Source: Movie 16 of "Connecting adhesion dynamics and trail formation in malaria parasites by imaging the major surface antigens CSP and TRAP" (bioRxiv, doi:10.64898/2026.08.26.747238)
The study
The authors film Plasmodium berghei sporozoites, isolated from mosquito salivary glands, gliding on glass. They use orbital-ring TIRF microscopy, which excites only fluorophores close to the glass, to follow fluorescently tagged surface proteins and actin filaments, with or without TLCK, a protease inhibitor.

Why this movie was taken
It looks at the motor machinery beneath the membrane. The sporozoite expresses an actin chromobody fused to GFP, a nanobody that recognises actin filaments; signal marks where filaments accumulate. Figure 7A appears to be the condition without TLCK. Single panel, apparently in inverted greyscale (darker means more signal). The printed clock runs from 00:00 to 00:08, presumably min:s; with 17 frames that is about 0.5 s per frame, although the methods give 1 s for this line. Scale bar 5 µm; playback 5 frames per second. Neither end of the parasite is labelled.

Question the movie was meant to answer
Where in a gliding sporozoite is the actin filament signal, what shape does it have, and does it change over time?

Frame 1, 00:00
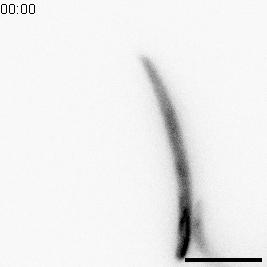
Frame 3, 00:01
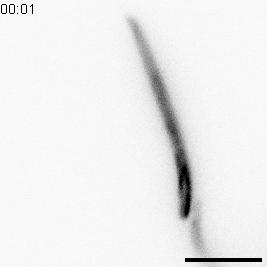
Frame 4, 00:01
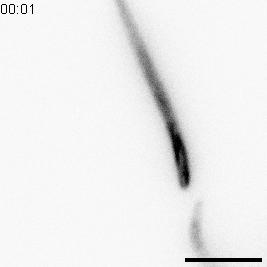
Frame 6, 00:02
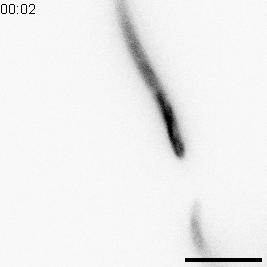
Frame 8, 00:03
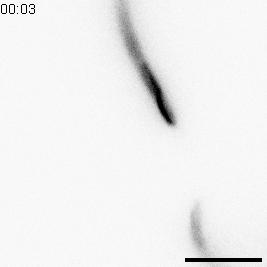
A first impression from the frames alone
Actin pool forms a closed loop: two strands around a paler core, meeting at both front and rear. Seen: in frames 1-4 chromobody forms two dense strands that separate around a paler core and rejoin both at the rear tip and at a front apex about 3 µm ahead. In frame 4 the front apex on the concave side is the densest part. A uniform cap or a filled cytosolic pool would not look like this. Known: cryo-tomography of P. falciparum sporozoites shows filaments beneath the membrane at the rear (cited in my notes). Inference: the front closure is what a simple sleeve does not predict. It could be a filament ring at the front edge, two strands crossing on a helical path, or filaments draped around an organelle that excludes chromobody. If it recurs, it would suggest an ordered rear actin structure rather than a passive pile-up.

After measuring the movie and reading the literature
Malaria parasite's rear actin: passing arch, not loop
In one gliding malaria parasite, actin at the rear showed two strands joined at the front like an arch for about 1.5 seconds before becoming a single diagonal band, which fits the helical bundle the authors already report better than a lasting closed ring.

The tests that would settle this, a volume marker, a nuclear marker and three-dimensional imaging, do not exist for these cells. The surface-label movies could not serve as a control because they are saturated.

A gliding Plasmodium sporozoite drives its motor with actin filaments beneath the surface membrane, and filaments collect at the rear. The first reader saw this pool as a closed loop. I find an arch open at the rear, clear in 3 frames (2-4) of one of two untreated cells.

In those frames two strands lie 0.36-0.45 µm apart at about 1.6-2.9 µm from the tip. In frame 3 the paler core is up to 49 grey levels below the weaker strand, several standard errors, with little clipping. The strands merge in front at about 3-3.6 µm. Towards the rear one limb fades while the other runs on, so rear closure is not shown. Frame 1 agrees by eye only.

The arch is brief. Between frames 3 and 7 the concave limb's bright end moves from 2.21 to 0.52 µm from the tip as the convex strand fades, and frames 7-11 show one diagonal strand. A correlation test supports a rearward shift only modestly in this cell, and finds none over 70 frames of Movie 17, where the dense side alternates along the cell but stays put. The shift is therefore a one-cell event, most simply explained if that cell rolled; rolling itself was not measured.

The first reader's geometric point partly survives. Simulated single helices and a uniform sleeve gave no two resolved peaks. Two-strand helices did, but only at depths of 0.5 µm or more and not at the 0.1-0.2 µm expected of TIRF. A hand-drawn hairpin did at every depth, so a folded-back bundle stays open, as does an organelle excluding the probe. These models assume one radius and rank ideas without proving one.

Movie 17 shows weaker paired strands in 3 of 71 frames, and the TLCK-treated Movie 18 in 0 of 117.

The preprint already reports a helical structure at the rear of this very cell, and the Figure 7A zoom displays the arch. It does not mention two strands or a front apex, and Figure 7G draws one bundle. The supplements contain nothing on actin. Cryo-tomography found a basal filament shell in P. falciparum and no ring at the basal pole, and helical guidance with a basal cap in Cryptosporidium. The finding is mostly the authors' helix caught at one angle. What may be new is only that it can show more than one strand, and two example cells are too few to say how often.

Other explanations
(1) Folded-back, branched or oppositely winding bundle with a real front apex, about 18%. For: a modelled hairpin was the only model to give two peaks at every depth tried, including 0.1-0.2 µm (2 of 16 phases there, 5-6 of 16 deeper). Against: it was drawn by hand to make an arch, and the arch is seen clearly in 3 frames of one cell. (2) Filaments around, or probe excluded by, an organelle such as the nucleus, about 10%. For: no marker excludes it. Against: core sits 1.6-2.9 µm from the tip and is gone within 1-2 s, though rolling could hide it. (3) Optical section of a uniform shell, about 5%. Against: simulated sleeve, one tube radius only, gave no two peaks at any depth; limbs are unequal. (4) Noise, clipping or blur, about 2%: dips exceed several s.e. in three consecutive frames. A rigid ring or loop on a rolling cell is not separately excluded; it falls within rival 1.

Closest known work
Nearest: the source preprint 10.64898/2026.08.26.747238 (opened): same cell, helical rear bundle, arch visible in Figure 7A; what is left is the mention of two strands and their brief, one-cell change. PMC9439217 (opened passages): first chromobody in P. berghei sporozoites, rear accumulation mostly constant during motility, some nucleus-and-back signal. PMC12019134 (opened passages): cryo-ET of P. falciparum sporozoites, basal one-filament-deep shell in some cells, cytoplasmic bundles, explicitly no ring-like structure at the basal pole; no live dynamics. PMC10412601 (opened passages): Cryptosporidium, helical guidance of F-actin and a basal cap of flat, multilayer sheets; no live dynamics. PMC11631758 (opened passages): Toxoplasma, theory and imaging of rearward or recirculating actin, vortical posterior polarity; not a sporozoite bundle.

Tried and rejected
My earlier view that the bundle itself moves within the cell: tested in Movie 17 and not found there, so dropped. First straightening merged the neighbouring cell in frames 1-3; redone. The automated detector missed frame 1 and flagged frame 12, when the cell's front had left the focus or field; frame 12 is not counted. CSP-GFP detections (22 of 34 frames) go against specificity at face value, but that display is saturated and trails and a second cell enter the mask, so a surface-label control is missing rather than passed. Movie 14 is a colour overlay, not measured. Two-strand helix models failed at TIRF-like depths of 0.1-0.2 µm. How many cells show the arch cannot be counted: two untreated example cells only.

